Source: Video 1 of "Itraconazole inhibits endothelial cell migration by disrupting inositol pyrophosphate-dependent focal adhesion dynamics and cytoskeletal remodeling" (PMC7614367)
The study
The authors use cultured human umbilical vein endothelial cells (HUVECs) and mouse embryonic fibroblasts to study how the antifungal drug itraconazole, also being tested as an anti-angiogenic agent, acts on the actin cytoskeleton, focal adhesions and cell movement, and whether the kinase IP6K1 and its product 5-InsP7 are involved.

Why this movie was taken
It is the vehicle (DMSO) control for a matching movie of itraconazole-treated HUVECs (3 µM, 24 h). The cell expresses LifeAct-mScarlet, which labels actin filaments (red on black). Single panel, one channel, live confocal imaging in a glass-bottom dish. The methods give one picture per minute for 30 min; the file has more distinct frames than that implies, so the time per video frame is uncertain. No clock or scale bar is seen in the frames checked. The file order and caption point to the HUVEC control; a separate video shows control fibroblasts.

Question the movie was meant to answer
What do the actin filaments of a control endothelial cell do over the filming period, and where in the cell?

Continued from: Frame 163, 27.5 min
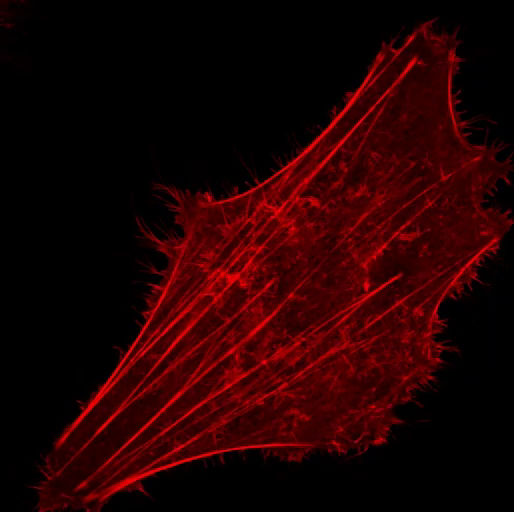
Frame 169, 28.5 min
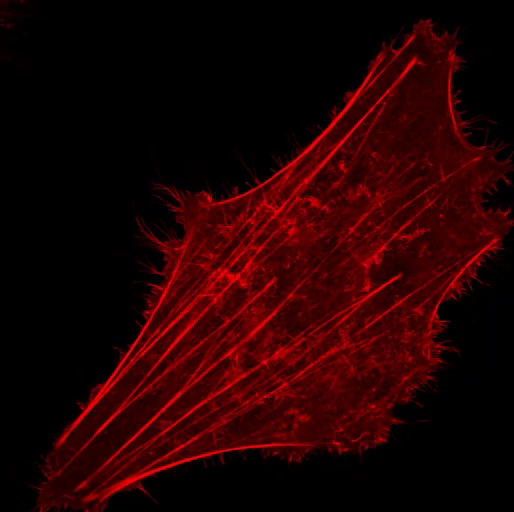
The cell is loosening the actin it had just concentrated and gathering it elsewhere, so compaction again proves short-lived. In one step, the knotted strand bordering the actin-poor area loses its bright lower end and broadens higher up, while the nearby frilled bar spreads into a thin, branched strand. Toward the narrow pole, a diffuse patch among the lower fibres opens into a loop as its neighbour sharpens into a spiky star. The cluster on the central bundle's flank largely persists, so sites probably turn over independently. A slight focus change may explain the dimmer central fibre. The bright spot near the right-hand corner fades while its fibre stays continuous, favouring an overlying cluster.

At the upper pole, the sideways spike gives way to a blunt, actin-rich knob, perhaps a filopodium folding back into a small ruffle. A small rounded bulge appears on the left-hand edge near the narrow pole, possibly a ruffle; a bleb cannot be excluded. The main fibres keep their ends, consistent with lasting anchorage without migration.

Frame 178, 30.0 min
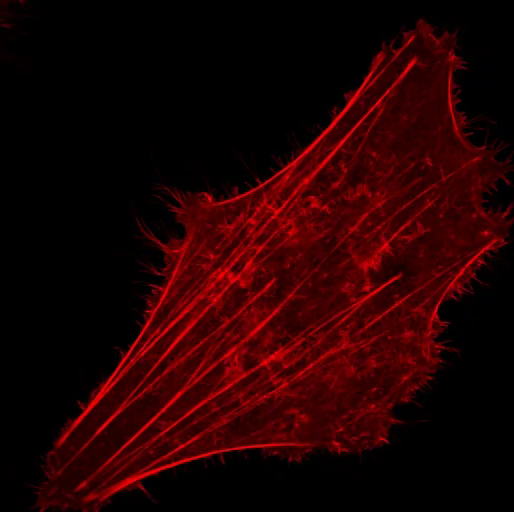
The cell ends the movie still reshaping its small surface actin assemblies among stress fibres that have largely stayed put. In one step, the strand bordering the actin-poor area spreads at its upper end into a dense, fringed fan while its lower stalk thins, probably as new filaments fill a small membrane fold. Among the lower fibres toward the narrow pole, the recent loop gives way to a denser clump as the spiky star beside it breaks into thin strands. The cluster on the central bundle's flank largely persists, again suggesting separate control of each site.

The knob at the upper pole dims into a smoother fold without extending the margin. The left-hand bulge flattens, so it was transient, but a ruffle and a bleb both remain possible.

Most main fibres still share their earlier courses and ends, but the outline does not. The left-hand concave edge now lies about 5% of the cell's length inside its starting line near the corner, with spikes remaining outside, and the upper concave edge beside it has moved in by about 1%. This control baseline is therefore rapid cluster turnover among lasting, probably tensed fibres, with one corner retracting slowly and no visible migration of the whole cell.

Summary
This endothelial cell carries two actin systems. Long stress fibres, probably tensed by myosin and anchored by adhesions, hold its shape, while small spiky or folded clusters constantly form and dissolve.

Most fibres keep their courses from 0 to 30 min. The large central cluster at 0 min loosens by 3.9 min. Clusters spread along the central bundle at 12–14 min, condense elsewhere at 16.3 min and loosen at 17.3 min. The fading at 18.3 min and return at 24.2 min were probably largely focus changes: fibre ends dim and recover at both poles, as if the focal plane rose off the dish and came back. Clusters follow the fibre ends rather than the middle lengths, so many probably lie near the lower membrane. Local turnover continues to the end, including a fringed fan at 30 min. Filopodium-like spikes come and go without leading an advance.

The outline is less fixed than the fibres. The left-hand concave edge drifts inward from early on, moves fastest at about 13–19 min and ends about 5% of the cell's length inside its start near the corner, leaving spikes outside. The lower part of the broad side recedes by up to about 2%, mostly before 20 min. The area covered falls by about 3%; the cell as a whole does not visibly migrate.

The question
The movie answers this partly. In this control cell, the main stress fibres along the axis largely persist with the same ends, while filaments in clusters over the central bundle, among the lower fibres and beyond the central fibres rearrange between images. Spikes at poles and corners also turn over. The 0, 10.2, 16.3, 24.2 and 30.0 min frames show this contrast. They also show the left-hand corner retracting, so "stable" applies to most of the fibres, not to the whole edge.

The file holds 30 separate images, which fits one per minute, so anything faster is missed. Focus changes and a single cell limit firm rates. Tension, adhesions and molecular turnover are not measured, LifeAct itself can alter stress fibre dynamics at high dose (PMC6397297), and this movie alone cannot show itraconazole's effect.

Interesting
1. The left-hand edge swings in from its corner, with little movement near the narrow pole, and most outer spike tips stay in place as the margin leaves them. They look like retraction fibres, suggesting gradual adhesion loss under local contraction. The movement is clear, the cause likely but unproven. Co-imaging paxillin and myosin light chain, with ROCK inhibition, would test it.

2. One upper stress fibre near the right-hand corners ends progressively farther inward, by about 3% of the cell's length, while two free-ended fibres lower down barely move. Its adhesion may slide, or its tip may lose filaments. The shortening continues through focus changes and is fairly clear; its cause is not. Paxillin or zyxin imaging in z-stacks would separate these options.

3. Surface clusters recur along the central bundle but change independently of one another, and their sharpness follows the anchored fibre ends. They may be protrusive or adhesive assemblies on the lower membrane rather than ruffles on top. The link to the fibre ends is strong, but the height is inferred. Fast z-stacks or TIRF with membrane, integrin and fascin or Arp2/3 markers, plus CK-666 or formin inhibitors, would test it.

